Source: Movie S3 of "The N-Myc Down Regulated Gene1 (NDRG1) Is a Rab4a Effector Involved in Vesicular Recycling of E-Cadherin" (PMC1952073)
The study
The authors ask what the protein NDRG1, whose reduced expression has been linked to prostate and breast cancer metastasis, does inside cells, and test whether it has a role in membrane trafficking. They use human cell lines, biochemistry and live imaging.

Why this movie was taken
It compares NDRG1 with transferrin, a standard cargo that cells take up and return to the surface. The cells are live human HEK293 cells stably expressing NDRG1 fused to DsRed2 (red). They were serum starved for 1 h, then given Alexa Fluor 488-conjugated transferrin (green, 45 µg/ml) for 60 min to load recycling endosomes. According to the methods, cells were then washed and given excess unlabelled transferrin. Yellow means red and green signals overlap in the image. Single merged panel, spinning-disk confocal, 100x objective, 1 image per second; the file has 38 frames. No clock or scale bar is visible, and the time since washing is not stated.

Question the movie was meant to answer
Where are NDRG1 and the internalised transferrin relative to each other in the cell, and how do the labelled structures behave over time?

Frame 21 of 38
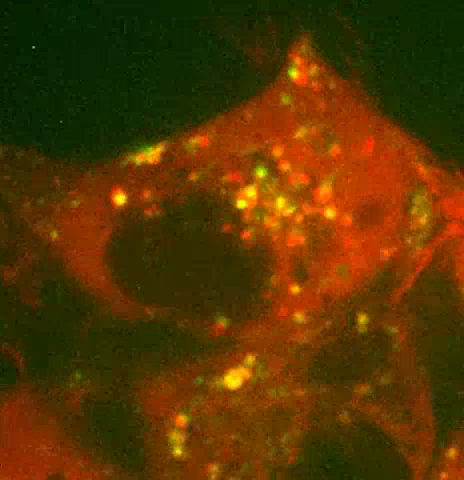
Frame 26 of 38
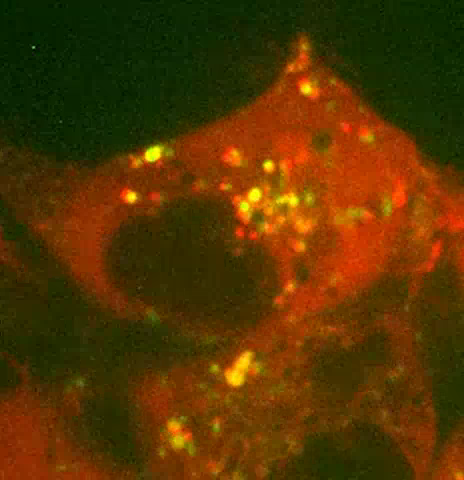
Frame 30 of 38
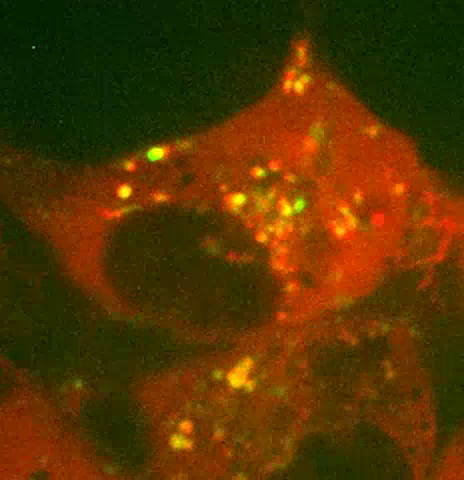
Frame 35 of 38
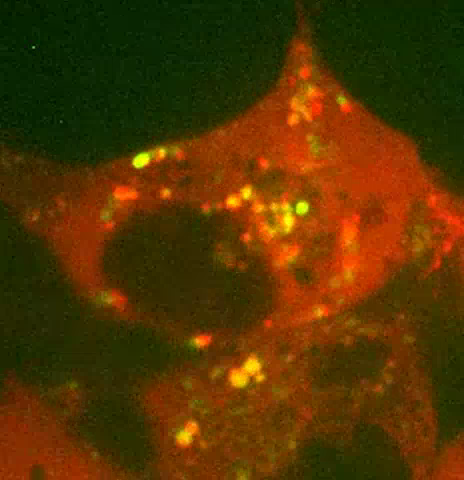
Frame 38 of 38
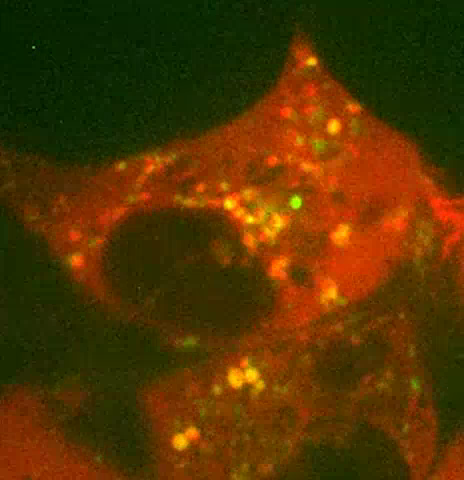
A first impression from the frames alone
A nearly stationary transferrin-rich endosome stays poor in NDRG1 and looks brighter late while transferrin elsewhere fades. Seen: a round transferrin-bearing body stands out from frame 29, dims and blurs around frames 32-33, and is sharp and strongly transferrin-rich in frames 34-38, beside neighbours that carry both labels. It moves little, so the exposure lag that splits labels on moving carriers cannot explain it. Its late brightness runs against the overall transferrin loss. Inference: NDRG1 may be recruited only at certain endosomal stages, or this compartment may retain or gain transferrin. Refocusing could explain the brightening but less easily the label ratio.

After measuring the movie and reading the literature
One transferrin-rich endosome carries variable, often little NDRG1
One slow, transferrin-filled body beside the nucleus shows little NDRG1 in four of the eight frames where it is sharp, but an intermediate or ordinary NDRG1 signal in the other four, and its late brightening cannot be shown because the image is clipped.

Most transferrin-loaded endosomes beside this cell's nucleus also carry NDRG1. The first reader picked one body that looks greener than its neighbours and said it stays poor in NDRG1 and brightens late.

This is one body in one cell in one movie, and the deciding tests (raw channels, depth stacks, Rab markers) cannot be run. The body is real. It moves a few pixels per second and the colours are registered. In four of its eight sharp frames (29-31 and 38) its red is low, and its ratio is the lowest or second lowest in the cell. None of 22 other bright tracks drops so low. So low visible NDRG1 on a slow transferrin body is confirmed for those frames, and sideways exposure lag does not explain it.

'Stays poor' is wrong. Red is intermediate in frame 34 and mid-field among neighbours in 35-37, then falls. Late transferrin gain is not shown: the core hits the display maximum early and late, and mean excess rises only about 3%, although the bright area is larger. Other spots fade, making this one relatively brightest.

The body halves in brightness in frames 32-33 and returns. The one neighbour measurable there keeps 93-94%, so this is not whole-field defocus. Movement of this body through the focal plane is my inference.

Can the red be trusted? Chroma blocks are about as wide as the body. In a strong-compression model, constant red can appear to swing by 60 units, but the observed order of low and high frames never appeared in 64 runs at any setting. That counts against my first explanation, that only compression varied. The model is not the real codec, which I do not know. I therefore favour a low-NDRG1 endosome with passing overlap or codec error in frames 34-37, at about 55%. Brief recruitment of NDRG1 is possible but untested. Slow spots do not clearly form two groups, though three mixture components fit better than one.

The source paper describes transferrin-positive early endosomes without NDRG1, shows them after a 5-minute pulse in Figure 6A, and finds NDRG1 fractions negative for Rab5a. Sixty minutes of loading also fills early endosomes (established knowledge), so such a body is expected. Transient contacts between recycling and early endosomes are known. What is left as new is this body's changing red, and it is weak. Simultaneous two-colour stacks with Rab4, Rab5 and Rab11 would decide.

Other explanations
1. Real overlap or contact by a separate NDRG1 vesicle in frames 34-37 (included above as unresolved overlap; functional contact alone about 15%). For: red is to the right in 34 and strongest to the left in 36 (a check maps); codec model fails on the pattern. Against: red and green centroids lie within 0.9 px in 34-37, chroma is coarse, and no visitor was followed in or out.
2. Distinct NDRG1-poor stage, or NDRG1 recruitment and loss in seconds (about 15%). For: repeated lows in a slow body; atypical red range. Against: the 37-to-38 fall of about 59 is below the 99th percentile (74) of track steps; one body; no marker. Two populations are not established: BIC for slow bright spots is 816.6, 818.5, 798.2 for 1, 2, 3 components. The three-component fit is best, which speaks against a single Gaussian, but clipping and compression distort this distribution.
3. True transferrin gain or retention (about 10%). For: larger bright area late. Against: same clipped peak before and after; mean excess rises only about 3%.
4. Codec error alone creating all low red (about 5%). Against: low red recurs in four frames with chroma dips to -19 to -35.
5. Misregistration: median shift 0,0 px. Sideways exposure lag cannot explain 30-31 and 38; axial movement between sequential exposures cannot be tested.

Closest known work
Nearest: PMC1952073 (source, opened). Same: transferrin endosomes lacking NDRG1 after 5 min; Rab5a-negative NDRG1 fractions. Left over: one perinuclear body at 60 min whose red reading changes over seconds.
PMC10511057 (opened in passages): Rab4B/MON2 recycling endosomes approach, contact and leave early endosomes without fusing; transferrin receptor dots separate from SNX3 early endosomes. Same kind of transient association; no NDRG1.
PMC8516652 (opened in passages): NDRG1 alters EGFR trafficking; the passages show no transferrin-endosome heterogeneity.
PMC9359993 (abstract opening only): kiss-and-run of Rab5 vesicles with sorting endosomes; no NDRG1.
Rab4/Rab5/Rab11 mosaic organisation is established knowledge; the paper I tried was unavailable.

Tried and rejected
Rejected: channel misregistration; frozen or repeated frames; display change (background constant); whole-field defocus in 32-33 (only one neighbour measurable); 'stays poor'. My first reading, constant modest red plus compression, explained the values one at a time but failed on their pattern, 0 of 64 runs per setting, so I lowered it. Unresolved: two populations, transferrin gain. Movie S4 is not a replicate.

